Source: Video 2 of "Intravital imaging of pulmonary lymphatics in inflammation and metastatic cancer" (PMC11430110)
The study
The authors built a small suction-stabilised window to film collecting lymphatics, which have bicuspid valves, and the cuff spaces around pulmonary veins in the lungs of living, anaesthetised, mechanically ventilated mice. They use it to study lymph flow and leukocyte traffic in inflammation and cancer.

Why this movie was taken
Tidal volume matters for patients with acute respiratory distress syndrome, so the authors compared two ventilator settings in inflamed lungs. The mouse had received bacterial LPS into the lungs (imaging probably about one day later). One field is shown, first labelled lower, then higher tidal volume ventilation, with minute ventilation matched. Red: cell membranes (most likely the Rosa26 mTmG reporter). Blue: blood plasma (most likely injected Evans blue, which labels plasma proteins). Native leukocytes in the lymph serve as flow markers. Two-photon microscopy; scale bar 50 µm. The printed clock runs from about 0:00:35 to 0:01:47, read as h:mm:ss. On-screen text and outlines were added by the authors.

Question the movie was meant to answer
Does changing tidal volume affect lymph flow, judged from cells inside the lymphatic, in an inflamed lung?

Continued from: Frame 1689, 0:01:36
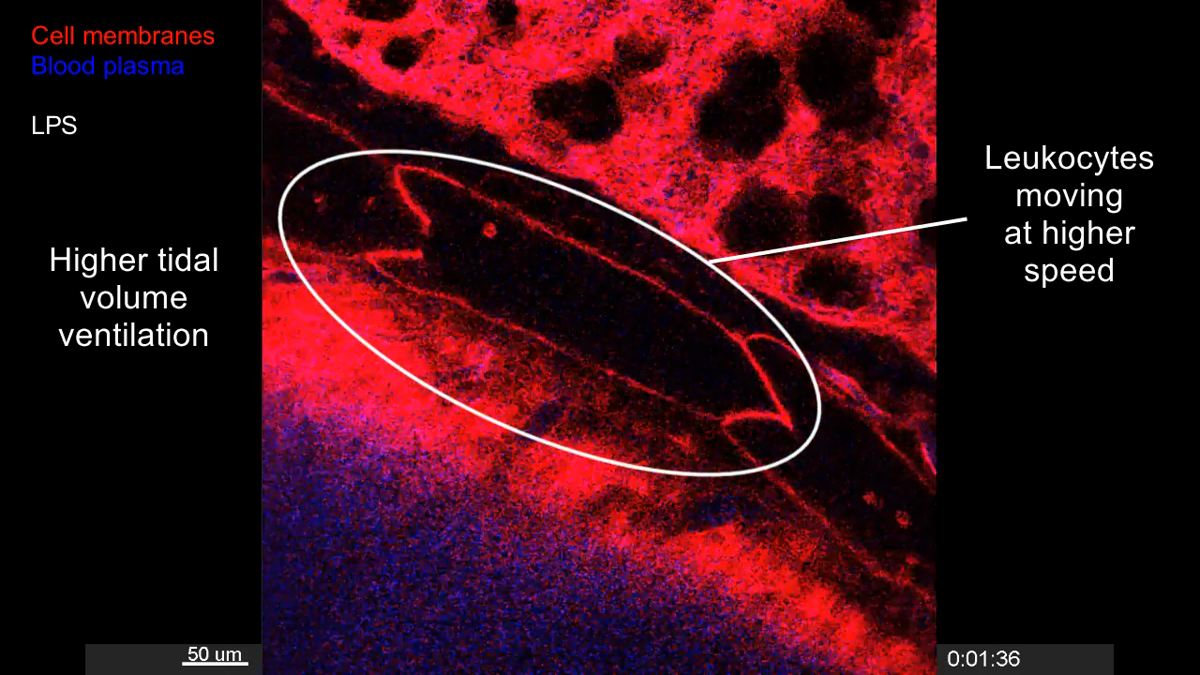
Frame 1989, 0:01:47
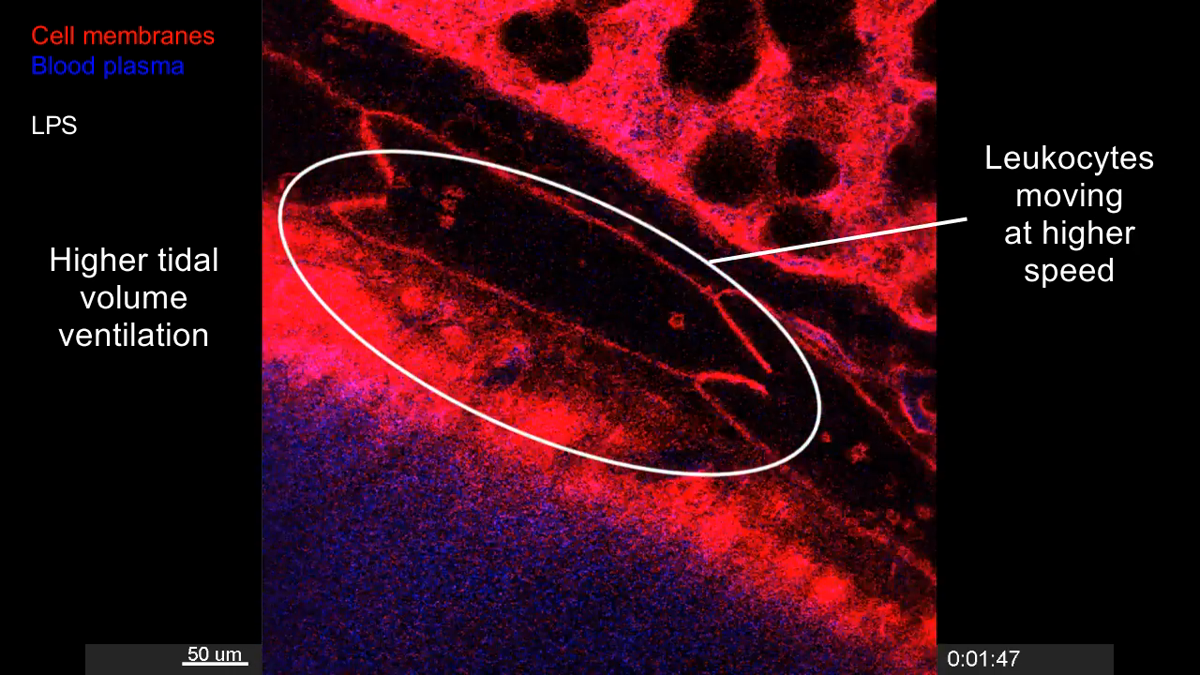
The lymphatic now has an open exit as well as an open inlet, the arrangement that lets lymph run straight through. The downstream leaflets, closed in the more stretched phase, part by about 17 µm as the airspaces shrink again, while the upstream tips stand about 14 µm apart. Such joint openings have recurred briefly at this setting. As the valves open, a probable leukocyte nearing the exit surges about 15 µm toward it, having slipped back more than 20 µm more slowly earlier in the breath. Cells therefore still slosh as they advance.

The net movement is nevertheless forward. The leukocytes that lay just inside the inlet 11 s ago crossed most of the segment in about 4 s, at 45–50 µm/s, and reached the exit near 0:01:41, after which cells appeared beyond the leaflets. More groups followed. The cell now roughly 230 µm inside is thus a later arrival, and the small cluster about 45 µm inside was caught entering through the inlet within the last second or two. More leukocytes share the segment than when the larger breaths began, so the lymph is also carrying a heavier cell load. With one field and no return to lower volume, tidal volume is a probable cause of the faster flow, not a proven one.

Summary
This collecting lymphatic drains the cuff between a pulmonary vein and the alveoli. Its lymph is pushed to and fro by moving tissue, and two bicuspid valves turn part of that motion into forward flow.

At lower tidal volume (0:00:35 to roughly 1:07), the upstream valve stood open most of the time and closed briefly, while the downstream valve rarely showed an opening. Leukocytes rocked by 10–20 µm yet advanced at about 7–9 µm/s. One crossed the inlet near 0:55, and another emerged at the exit near 0:56.

Near 1:08 the ventilator setting changed and breaths became larger and fewer, about 82 per minute. The segment now stretched about 10% per breath, against about 5% before. The upstream valve shut mainly in the stretched phase and opened as the segment shortened, consistent with refilling during deflation. Leukocytes became more numerous and crossed the segment at mostly 30–60 µm/s, and pairs shot through the opening exit (about 1:19 and 1:35).

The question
Yes, in this field. Cells that serve as lymph markers moved about four to five times faster at the higher tidal volume, and the gain was in net forward transport, not only in sloshing. Cells could be followed along the segment and were seen on both sides of the valves as they crossed.

The limits are real. Only cells in one optical plane were followed, and their speed is not the same as volume flow. The cells in view changed all at once at the switch, so the recording was probably cut there and the time at the new setting is unknown. One field, one order of settings and a simultaneous fall in breathing rate leave tidal volume a probable cause. Whether faster flow clears oedema was not tested.

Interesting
1. The upstream valve stays open about two-thirds of the time at both settings, while the downstream valve shows a gap in only about 5% of samples at lower volume and about 14% early at higher volume. Lymphatic valves elsewhere are biased open (PMC6650476), so higher downstream pressure may load the second. Fairly sure of the difference, not the cause. Test with volumetric imaging and pressure on either side of each valve.

2. A second rhythm shifts the tissue and gates the upstream valve at both settings, without lengthening the segment, so the ventilator is not its source. It is probably the heartbeat, since heart and breathing movements can both propel lymph (PMC7763507). In another LPS-treated lung from this study, a valve kept cycling with the ventilator off. Fairly sure of the rhythm, less of its source. Test with a recorded electrocardiogram and faster imaging.

3. Leukocytes go from none or one in the segment to several at higher tidal volume, and keep increasing to the end. Larger breaths might flush cells held upstream, but the probable cut and slow changes with time could contribute. Fairly sure of the increase only. Test by reversing the settings repeatedly and counting photoconverted cells upstream.

